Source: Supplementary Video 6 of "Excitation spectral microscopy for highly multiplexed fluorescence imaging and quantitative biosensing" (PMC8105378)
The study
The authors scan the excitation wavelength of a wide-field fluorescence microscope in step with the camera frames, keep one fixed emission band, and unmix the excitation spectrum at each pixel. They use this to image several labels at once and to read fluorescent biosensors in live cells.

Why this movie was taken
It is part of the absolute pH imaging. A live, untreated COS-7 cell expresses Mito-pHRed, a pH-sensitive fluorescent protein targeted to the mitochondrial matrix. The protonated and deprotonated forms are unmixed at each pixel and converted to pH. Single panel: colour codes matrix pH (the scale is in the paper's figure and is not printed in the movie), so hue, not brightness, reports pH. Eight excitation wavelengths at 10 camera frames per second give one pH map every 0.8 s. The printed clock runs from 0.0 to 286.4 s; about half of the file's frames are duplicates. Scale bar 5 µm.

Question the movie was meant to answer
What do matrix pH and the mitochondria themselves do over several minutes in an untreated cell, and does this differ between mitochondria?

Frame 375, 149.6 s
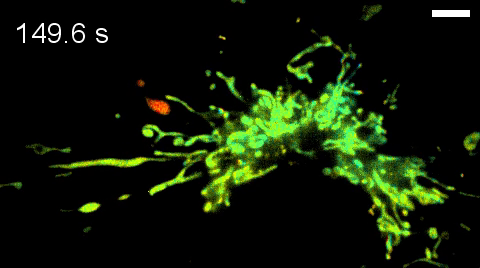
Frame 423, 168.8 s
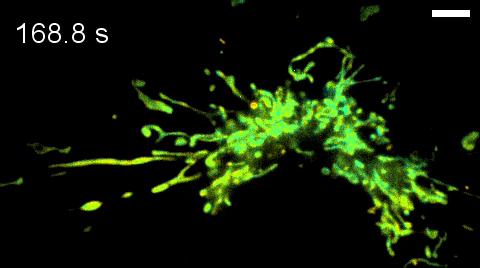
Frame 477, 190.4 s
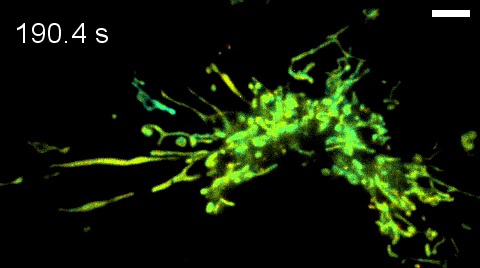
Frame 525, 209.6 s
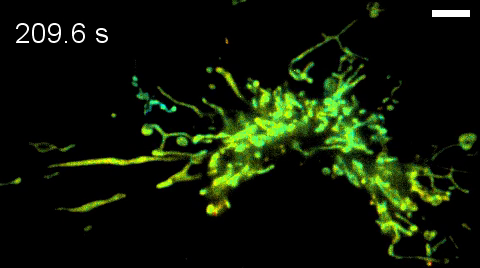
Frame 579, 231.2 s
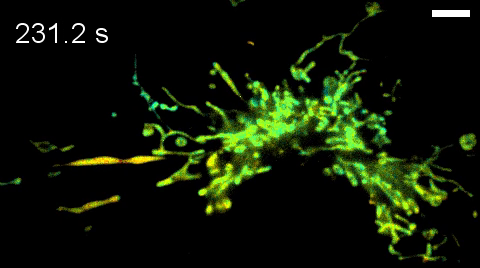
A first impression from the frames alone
Two isolated tubules turn strongly alkaline, contract within about 1 to 4 s, then recover pH and length together. Frames: the first tubule shifts at 142.4 s while still long and is a teardrop by 146.4 s. The second is shifted at 220.8 s while still thin and is drawn up into two spindles by 221.6 to 222.4 s. Both lengthen again as the reading eases. Known: uncoupling should acidify the matrix, so the direction fits a fall in membrane potential with pumping still running. Inference: the potential or ion change triggers contraction, perhaps by releasing the tubule from motors or tethers so that membrane tension shortens it. The outlines barely grow at collapse, which argues against swelling as the cause. Known: many earlier flash reports used cpYFP-family probes whose signal is disputed. pHRed belongs to a different protein family, so these events support a real pH rise.

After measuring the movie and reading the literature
Mitochondria turn alkaline and shorten, then relax
Two mitochondria in a resting cell suddenly became more alkaline and pulled in within a few seconds, then recovered over roughly half a minute; the source paper already reports and plots these same two events, and similar cycles are known in neurons.

Two of two claimed mitochondria do what the first reader described, but why they do so was not tested. No membrane potential, calcium, motor, tether or pH-insensitive signal was recorded, and raw excitation frames are not available.

The looped mitochondrion shifts in colour at 142.4 s with its length still 6.39 um, and shortens to about 3.66 um by 149.6 s. The long tubule shifts at 220.8 s and draws up from 15.4 to 11.6 um by 222.4 s. Each was stable in hue and span during the other's event. Moving tips show false colour because wavelengths are taken in turn, but the whole-organelle shift outlasts the movement. The paper's calibrated traces peak at about pH 8.2 and 8.05. A chain of mitochondria in Video 7, the only other untreated movie opened, repeats the jump, retraction and overshoot.

Order is less certain. At five thresholds, shape never led. Only the looped mitochondrion shows a clear pH lead; the long tubule is unresolved at 0.8 s per map, and Video 7's chain is ambiguous. Hue is also the less noisy measure, which favours early detection. Recovery is only partly joint: in the loop, colour half-recovers at 155.2 s and length at 161.6 s, but in the long tubule two length measures fall on either side of colour. The loop then becomes more acidic than before, and later thin and beaded.

The proposed mechanism is not established. An unchanged outline does not argue against swelling, since a tube that shortens at constant projected area must gain volume. A width-based proxy rises 12 to 156% in the loop depending on threshold, and 3 to 15% in the tubule, close to the blur limit. In the one CCCP movie, the network acidified strongly without collapse, skeleton length staying within 3263-3533 px against 3400-3490 before, with slight widening. Loss of potential alone therefore seems insufficient, though a bulk measure could miss single organelles.

The best classification is a spontaneous matrix pH flash with reversible contraction, and the source paper reports it. The text gives abrupt rises coinciding with abrupt shape changes and an overshoot. Fig. 3h-i shows and plots these very mitochondria, Fig. S4 another cell and Fig. S5 tandem jumps. The nearest independent paper, PMC4802380, describes shortening and re-elongation with redox events, and pH flashes, in neurons. PMC5331265 had already used pHRed to show that flashes are alkaline. What remains is a weak timing hint from one organelle.

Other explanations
1. Motion artefact of sequential wavelengths (under 5% for the events; near certain for coloured tips). For: cyan/red edges during movement at 220.8-221.6 s. Against: in A whole-object hue shifts with length unchanged and stays shifted at rest.
2. Thickness or focus effect on the ratio (about 5%). For: no pH-insensitive control. Against: hue never followed shape at any threshold in A, B, C or Video 7, and it overshoots baseline.
3. Osmotic swelling causing the rounding (about 50% in A, 20% in B). For: A's volume proxy rises at all four thresholds. Against: widths near the blur limit, size of rise threshold-dependent, B only 3-15%.
4. Release from motors or tethers (about 30%). For: fast retraction at near-constant volume in B. Against: nothing recorded tests it.
5. Illumination stress raising event frequency (about 30% as a contributor; untested). For: continuous excitation; phototoxic pearl-necklace mitochondria in an abstract. Against: similar events reported in neurons.

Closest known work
Nearest: the source, PMC8105378 (opened): same two mitochondria, pH traces, shape change and overshoot. Left as new: only a tentative order, pH before shape.
- PMC4802380 (opened, passages): nearest independent paper. Neuronal mitochondria shorten and re-elongate with redox events, long ones pearling and short ones rounding; single and multiple pH flashes with mito-SypHer. Differs: neurons, and the shape cycle is documented mainly on the redox sensor.
- PMC5331265 (opened, passages): HeLa pH flashes with Cox8-pHRed, time to peak about 3 s, duration about 7.7 s, coupled to potential drops. Already settles the probe-family point. No contraction found in passages read.
- PMC3981180 (opened, passages; abstract): OPA1-dependent flashes of about 0.4 pH units spreading between contiguous mitochondria. No contraction found in passages read.
- PMC3228761 (opened, passages): astrocyte alkaline transients, 0.24 units, 71 s. No shape change found in passages read.
- PMC8278022 (opened, passages): spontaneous depolarisation; searched words hit only references.
- PMC13627768 (opened, passages): review of mitochondrial pearling.
- PMC11853634 (not opened): phototoxic pearl-necklace mitochondria, abstract only.

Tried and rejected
- First ROI for B was misplaced on a branched neighbour ('B' rows); redone.
- Hue-to-pH conversion not attempted; pH values are the paper's.
- Summed brightness as a volume measure: rejected, not conserved (A 54 to about 68 units and back).
- Volume by revolution: threshold-dependent, kept as a sign only.
- Two other visible flashes (crescent at about 48 s, round body at about 261 s): ROI measurement failed. Hue moved only 98 to 90 and 75 to 83 although the colour change is plain by eye, because the regions include neighbours or are misplaced. No shape result is drawn from them.
- C's shape: rejected, since span also moved in its control window without a flash.
- Recovery lag as a general rule: rejected, because B's two length measures disagree.
- Duplicate frames: none among kept frames.

